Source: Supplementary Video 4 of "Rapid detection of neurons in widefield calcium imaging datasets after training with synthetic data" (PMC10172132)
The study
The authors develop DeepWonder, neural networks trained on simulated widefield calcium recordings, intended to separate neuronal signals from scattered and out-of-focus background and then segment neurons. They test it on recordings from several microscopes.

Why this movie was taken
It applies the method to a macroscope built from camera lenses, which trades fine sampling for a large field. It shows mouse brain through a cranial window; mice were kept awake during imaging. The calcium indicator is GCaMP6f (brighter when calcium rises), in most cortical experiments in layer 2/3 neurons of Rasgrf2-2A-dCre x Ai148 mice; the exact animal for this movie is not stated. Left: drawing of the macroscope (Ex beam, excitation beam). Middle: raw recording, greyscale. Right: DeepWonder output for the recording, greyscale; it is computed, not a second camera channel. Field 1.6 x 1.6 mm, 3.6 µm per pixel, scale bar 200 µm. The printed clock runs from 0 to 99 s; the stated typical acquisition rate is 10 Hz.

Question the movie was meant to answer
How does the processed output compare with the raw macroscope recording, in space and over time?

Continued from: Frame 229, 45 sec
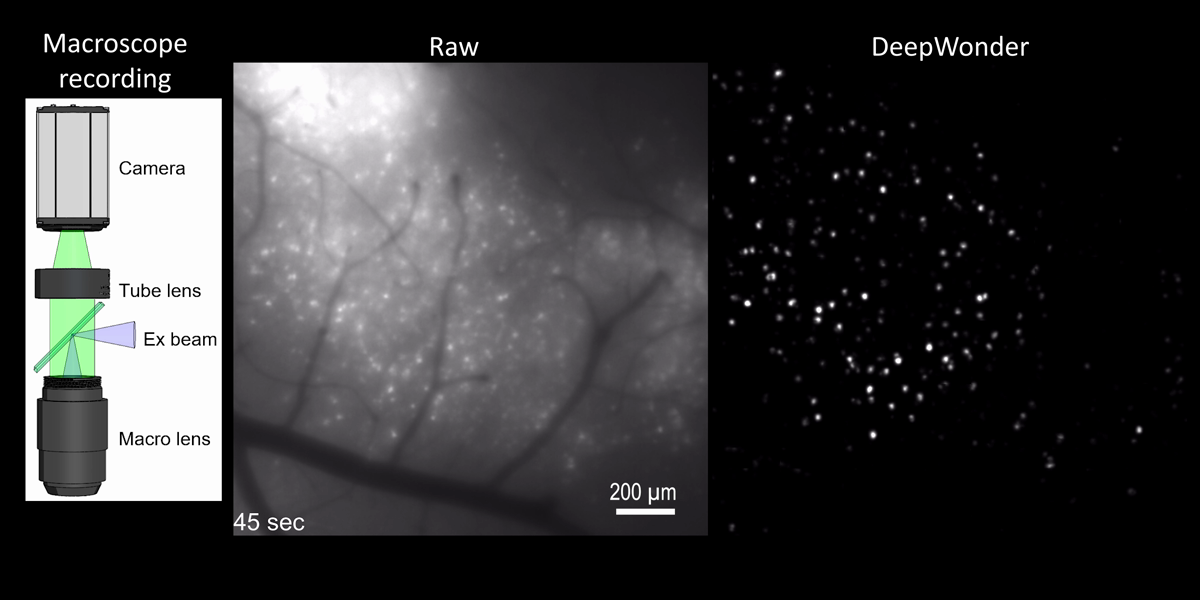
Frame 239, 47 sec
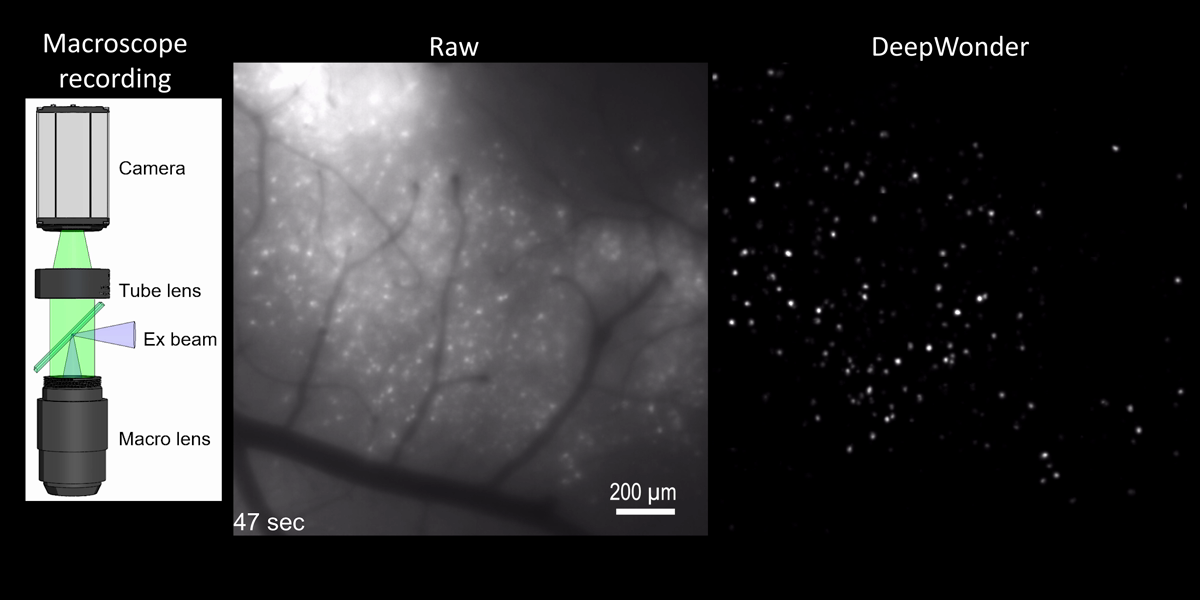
The burst starts to wind down, from about 140 to 115 active cells, but unevenly. By 47 s GCaMP6f has faded in several cells near the central vessel's upper end and in part of the tight group right of the left-hand long vessel, as expected when firing slows and calcium is cleared. One member of that group stays bright, so spiking probably continues in it. In the left cluster the earlier leaders fade, yet a different set brightens from about 46 s, so that cortex replaces its active cells rather than falling quiet.

Beyond the right-hand vessel, a small lower group strengthens by 47 s, and a lone cell in the dim cortex above it brightens around 46 s and holds. These are visible in the raw recording too. A few cells do not show spread from the left, since others in the same region were already active near the peak.

Haze near the left-hand vessel's upper end reaches its highest level just before 47 s, about 26% above the quiet level, and then recedes on top of the still-raised general glow, suggesting neuropil or out-of-focus activity that the output excludes.

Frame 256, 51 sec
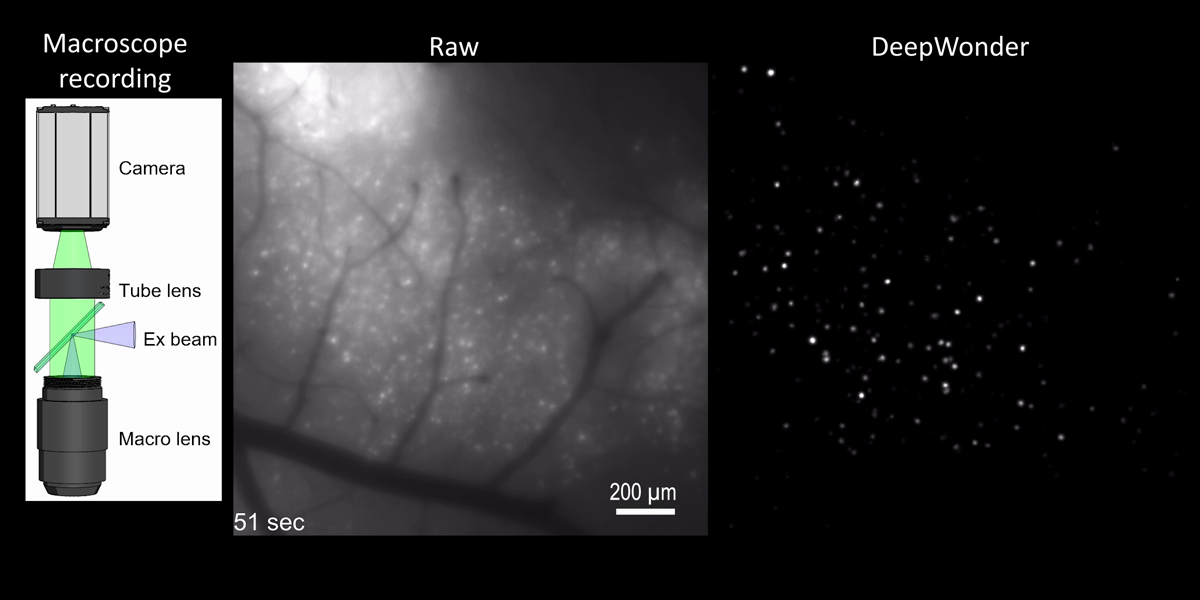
The burst decays slowly rather than ending: about 90 cells are still active at 49 s, twice the number before it began, and a small renewed rise to about 100 follows at 50 s. The left cluster outlasts many other cells, staying active through 49 s before GCaMP6f fades in most of its members. Beyond the right-hand vessel, the lower group and the lone cell dim over the same few seconds.

Around 50 s, a cell just right of the left-hand long vessel that had begun brightening a second earlier becomes strong, and another lower toward the central branch and a group above the side branch join it. By 51 s the cell at the small looped vessel brightens too. Renewed shared input could explain this timing, though local excitation is also possible.

Two cells between the central and right-hand vessels remain bright through most of the interval, probably through repeated spiking. The raw recording supports the left cluster's decline and the looped-vessel cell's rise; one sustained cell within the broad patch is clear only in the output, since saturation obscures it in the raw view. The diffuse glow is still 10–15% above its quiet level, so unresolved activity probably subsides slowly as well.

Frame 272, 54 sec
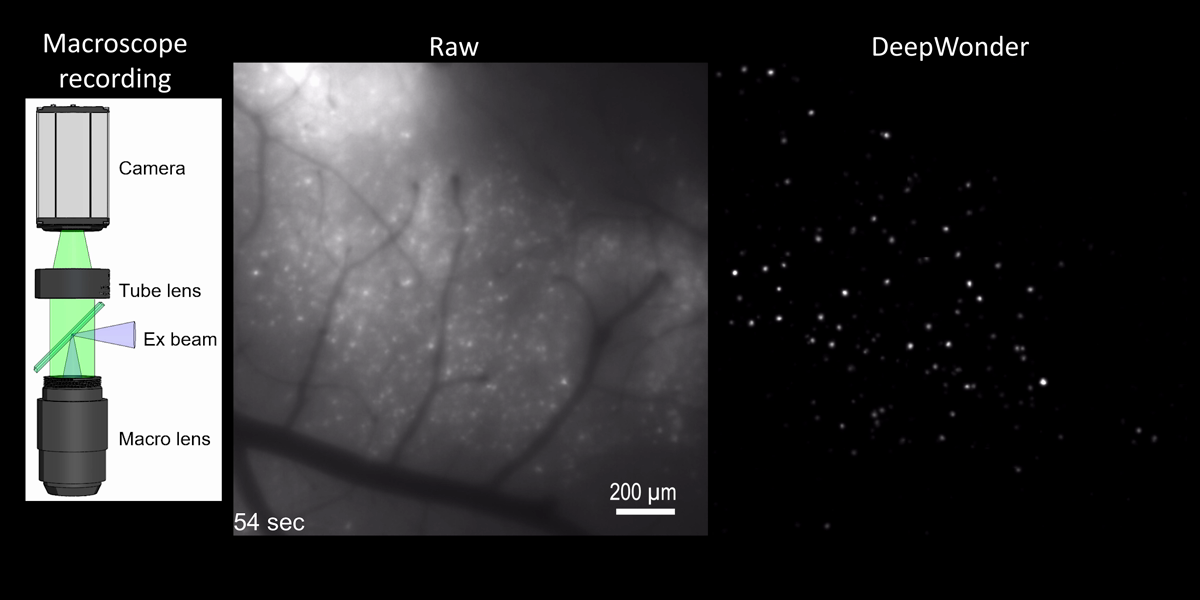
Active cells continue to turn over as the long burst fades, from nearly 100 to about 75. Two neurons hold the longest new responses: a cell at the left edge of the field brightens within second 51 and stays bright to 54 s, and one just left of the right-hand vessel climbs from 52 s, is strong by 53 s and holds. Both hold their peak far longer than most transients here, so they are probably spiking repeatedly.

Meanwhile the cell just right of the left-hand long vessel fades over about a second, and several cells above the side branch dim by 53 s, as expected once spiking slows and calcium is cleared. At the broad patch's margin two adjacent cells brighten in turn, near 52 and 53 s, while the margin cell that led at 41 s, about 95 µm away, stays silent. Close neighbours therefore join different parts of the same long episode. Two cells low beyond the right-hand vessel also become active from about 52 s.

The raw recording supports the two sustained cells and the margin cells. The looped-vessel cell weakens to about half its output by 54 s yet loses little in the raw view, so part of its light is probably resting fluorescence. The diffuse glow falls back toward its quiet level over the same seconds.

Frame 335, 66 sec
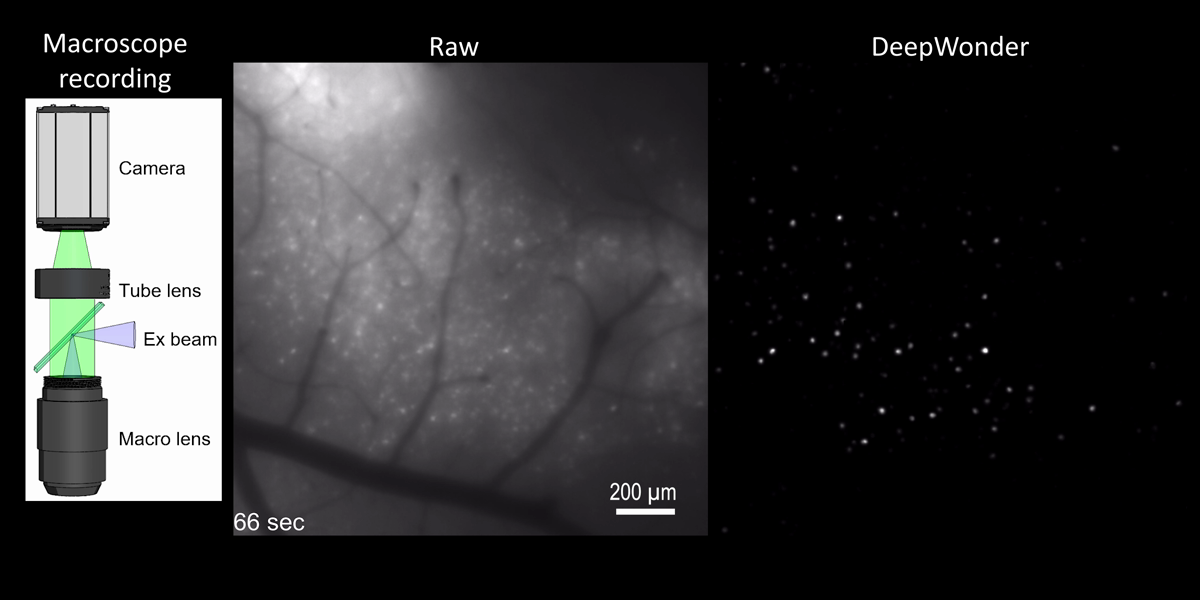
Neurons go through a brief broad active period at 58–60 s, with some 80 cells active at its height, a smaller one near 62 s, and sparser firing by 66 s. The left-edge cell stays bright to about 58 s, dims by 60 s and is faint by 64 s, while the cell left of the right-hand vessel weakens by 58 s. Both probably stop spiking repeatedly and clear their calcium.

From about 57.5 s GCaMP6f brightens in a group right of the left-hand long vessel, and it fades by about 61 s. From 61 s the lead passes to cells left of that vessel's upper part, where haze also brightens slightly, probably from neuropil or out-of-focus activity. One neuron beside the small upper-left vessel is bright at 56 s, weaker at 58 s and strong again at 60–61 s, suggesting separate spike trains. Shared input could recruit the cells at 58–60 s; the gathering near 62 s is small enough for chance overlap.

The looped-vessel cell brightens in both raw and output at 58 s, so active calcium rises ride on its resting glow. Beyond the right-hand vessel, the few detected cells join at 59–60 s in about the same proportion as those between the central and right-hand vessels.

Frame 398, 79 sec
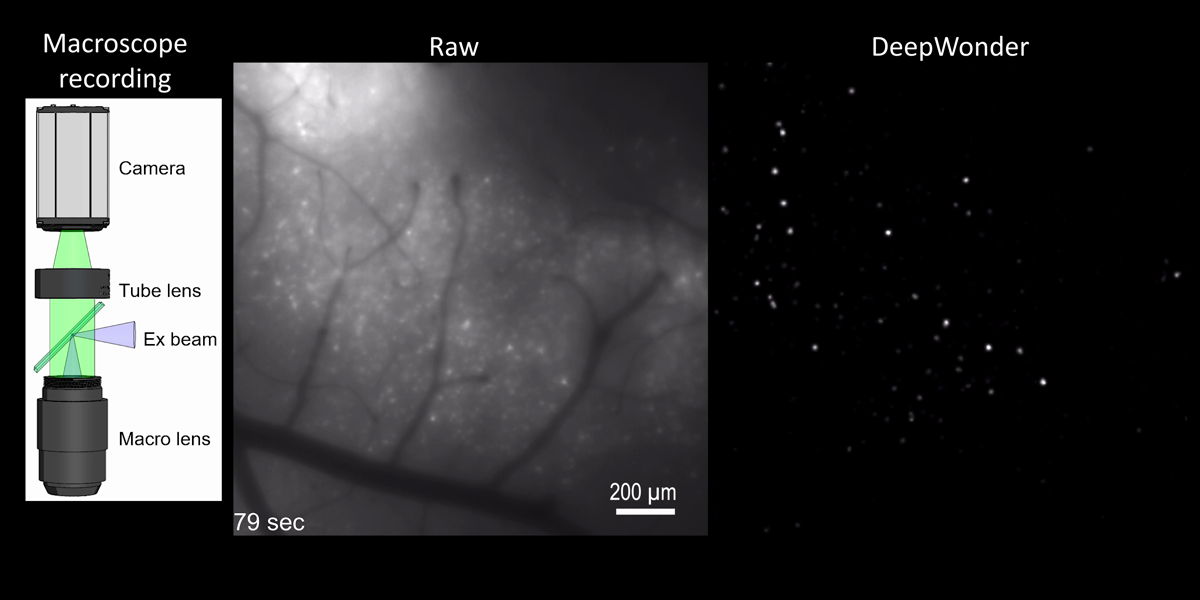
Neurons around the side branch fire in loose succession, with the field rising modestly from about 45 to 60 active cells before thinning to about 42 by 76–77 s, when a different set takes over. From 68 to 73 s cells between the central and right-hand vessels brighten in turn. At 75 s a small group at the base of the side branch, near the central vessel, is among the most intense. By 77 s GCaMP6f has dimmed in most of them, as expected once firing slows and calcium is cleared. Left of the left-hand long vessel, one neuron is bright at 73 and 75 s and weaker by 77 s, when its close neighbour, about 65 µm away, is stronger, so even these two are not locked together.

By 79 s a string of cells from the broad patch's margin down past the small upper-left vessel is active, along with a few separate central cells. Regional input or local excitation could recruit such a string, but a rise this small could also be chance overlap of independently firing cells. Beyond the right-hand vessel, a cell at the field's edge is bright at 77 and 79 s among mostly quiet neighbours.

The raw recording supports the side-branch group and the margin cells, which stand out even against the patch's glow.

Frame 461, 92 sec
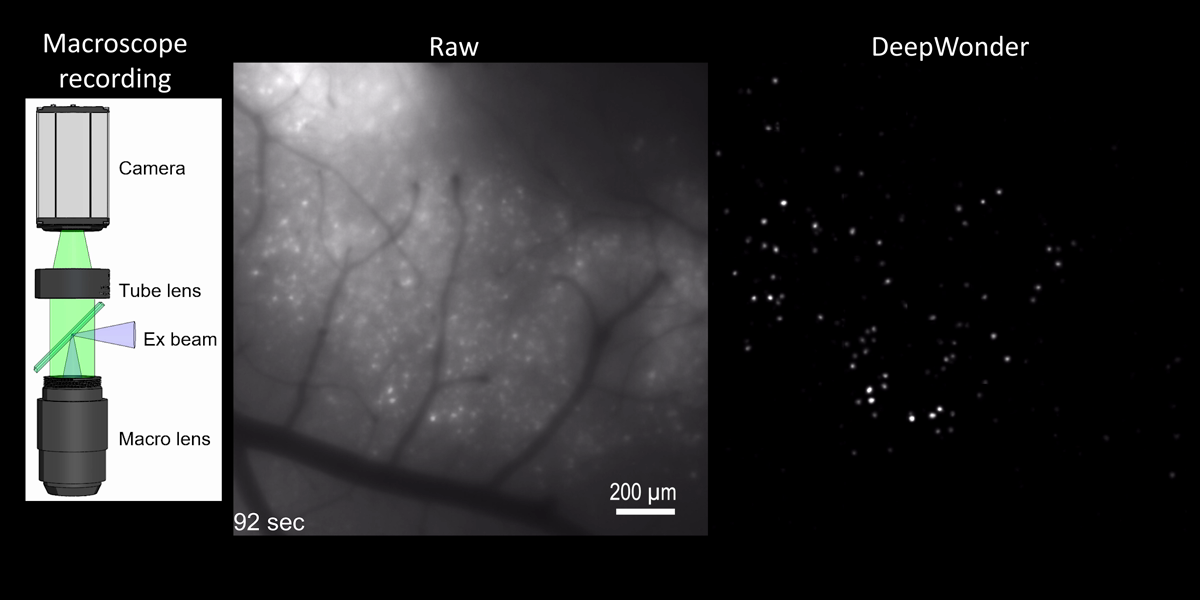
Neurons keep exchanging places at a nearly constant overall level, with a modest increase at the end: about 45–50 cells are active from 80 to 85 s, just over 40 at 86–87 s and about 65 by 92 s. At 81 s activity gathers around the side branch, and by 83 s it includes central cells and a tight group right of the left-hand long vessel. By 85 s many of these cells are weak, probably because firing slowed and calcium was cleared. A neuron in the broad patch stays bright through 83–88 s, even against the raw glow, so the dip is not shared by every cell.

At 87 s GCaMP6f brightens again at the patch's margin and the side branch's base. Cells left of the left-hand vessel are strongest at about 89 s, and by 92 s the lead has passed to low groups on both sides of the central vessel. A neuron beside the small upper-left vessel, bright at 79–80 s, is faint at 85 s and bright again from 88 s, so the same cell can rejoin.

Changing local recruitment explains this as well as common input does, since the rises are no larger than chance overlap could give. Raw and output agree on the main groups, and only one to four cells at a time are active beyond the right-hand vessel.

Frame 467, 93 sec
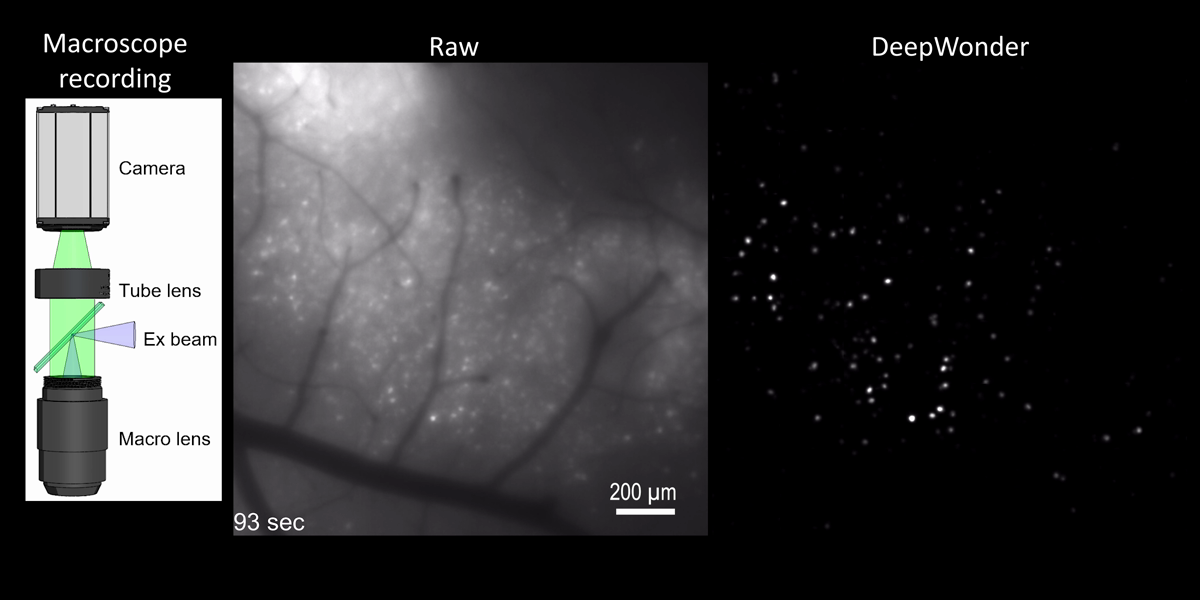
Neurons keep the renewed recruitment going by exchanging members within about a second. In the low group left of the central vessel, most cells lose GCaMP6f brightness gradually, as expected when firing slows and calcium is cleared. The brightest cell just right of that vessel holds, probably through continued spiking.

Newcomers join at different moments. The looped-vessel cell rises early and stays strong, a few cells at the side branch follow, and several in the cluster left of the left-hand vessel strengthen toward 93 s. A cell right of the central vessel's upper part lights up only at the end, while cells near the right-hand vessel's upper tip fade. Such staggered timing argues against one synchronous trigger, though shared input reaching cells of differing excitability remains possible.

Beyond the right-hand vessel, one low cell brightens midway and a neighbour joins by 93 s, but most stay quiet. The raw recording supports the left cluster and sustained low cell; the looped-vessel cell's resting glow makes its rise clearer in the output.

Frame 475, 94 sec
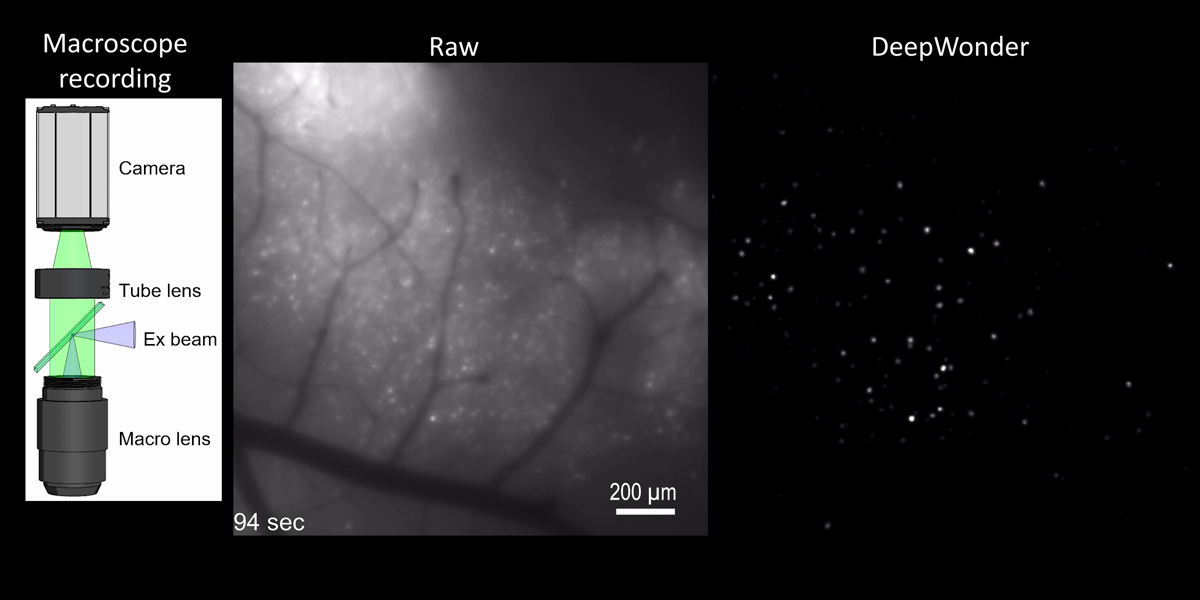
Neurons are winding down the renewed recruitment in the left cortex while scattered cells farther up and to the right begin firing. In the cluster left of the left-hand vessel and the low group left of the central vessel, GCaMP6f fades gradually over about a second, as expected when spiking slows and calcium is cleared.

The cell right of the central vessel's upper part, which lit up only at the end of the last interval, strengthens early and holds to 94 s in both raw and output, probably through repeated spikes. From about midway, others join: one just left of the upper central vessel, one near the tip of the branch beside it, and one near the field's edge beyond the right-hand vessel. These are too scattered to show a spreading wave. A side-branch cell stays bright, as does the sustained low cell, though it weakens slightly by the end.

The looped-vessel cell nearly vanishes from the output but remains visible in raw, again consistent with resting glow beneath its transients.

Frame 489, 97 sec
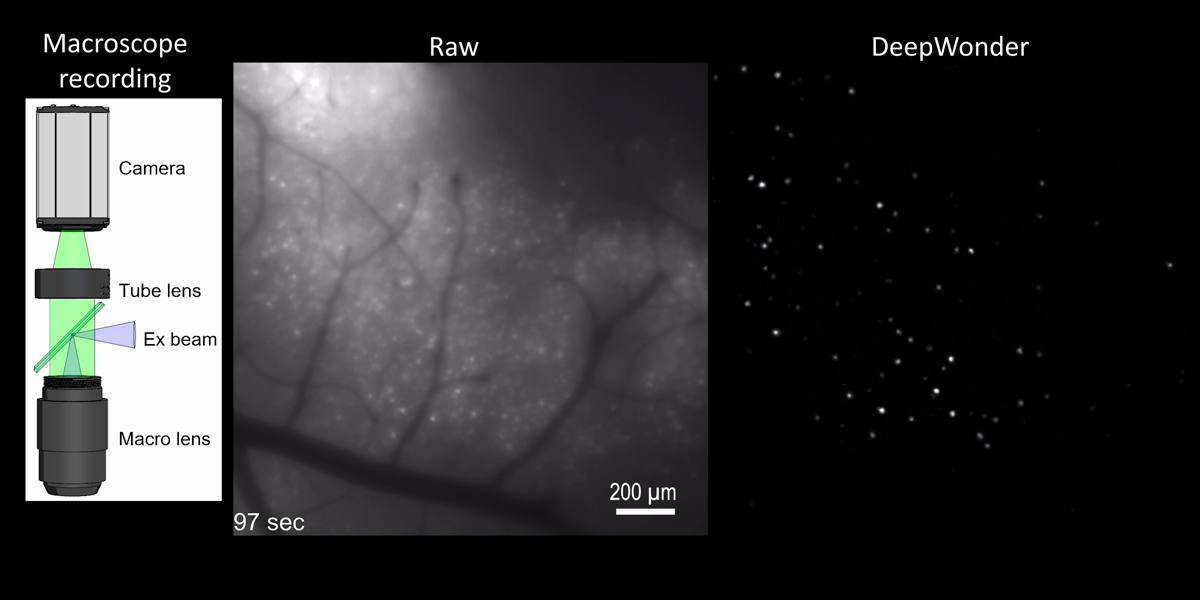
Neurons in the left cortex take up firing again as the scattered central cells drop out, so the lull lasts only a second or two. The cell just left of the upper central vessel and the one near the field's right edge lose GCaMP6f brightness gradually, and the sustained low cell finally fades by 97 s, probably because its long spike train has ended. Two cells left of the central vessel, above the side branch, brighten at about 95 s and dim within the next second or so, a briefer response.

During second 96, a neuron near the small upper-left vessels brightens, along with members of the left cluster, and cells within the broad patch follow. A cell left of the neighbouring branch tip begins in the same second and is bright and still climbing at 97 s. This order could reflect staggered regional input, but does not establish a spreading wave.

The raw recording supports the branch-tip cell and one patch cell, so the output is not inventing activity against that glow; other patch cells are clear only in the output.

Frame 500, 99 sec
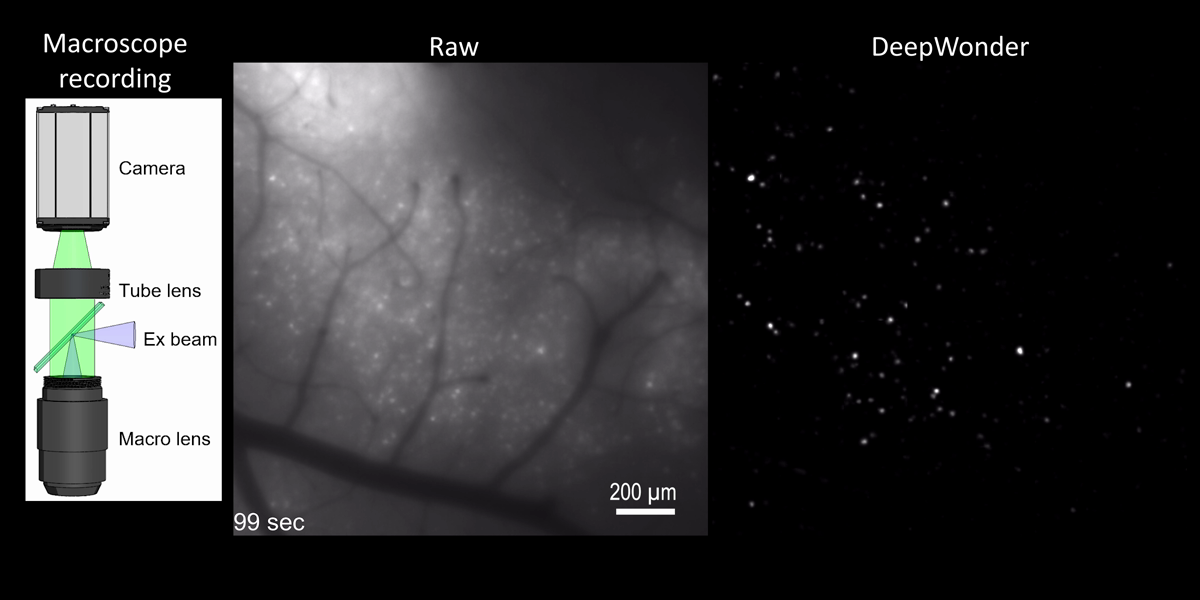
Neurons fall briefly quiet and then hand over activity once more as the recording ends. From 97 to 98.5 s active cells drop from about 50 to about 33, and the diffuse glow sinks about 5% below its usual level over the central cortex; in the last second the count climbs back above 50, with the newest recruits lying centrally and to the right. There, GCaMP6f in a cell left of the right-hand vessel climbs from faint to among the brightest, over several frames rather than in one jump, which suggests accumulating spikes. A cell beyond that vessel, some between the left-hand and central vessels, and several near the upper central branches join by 99 s.

The branch-tip cell peaks at 98 s, then weakens, and several broad-patch cells active at 97 s fade while a different patch cell appears. One neuron beside the upper-left vessel climbs throughout and one below the side branch stays bright, so both probably spike repeatedly.

The raw recording supports the two right-hand cells, those between the vessels and the upper-left cell, while vessels stay in place. Shared input with locally changing recruitment remains plausible but untested, since the movie measures neither input nor behaviour.

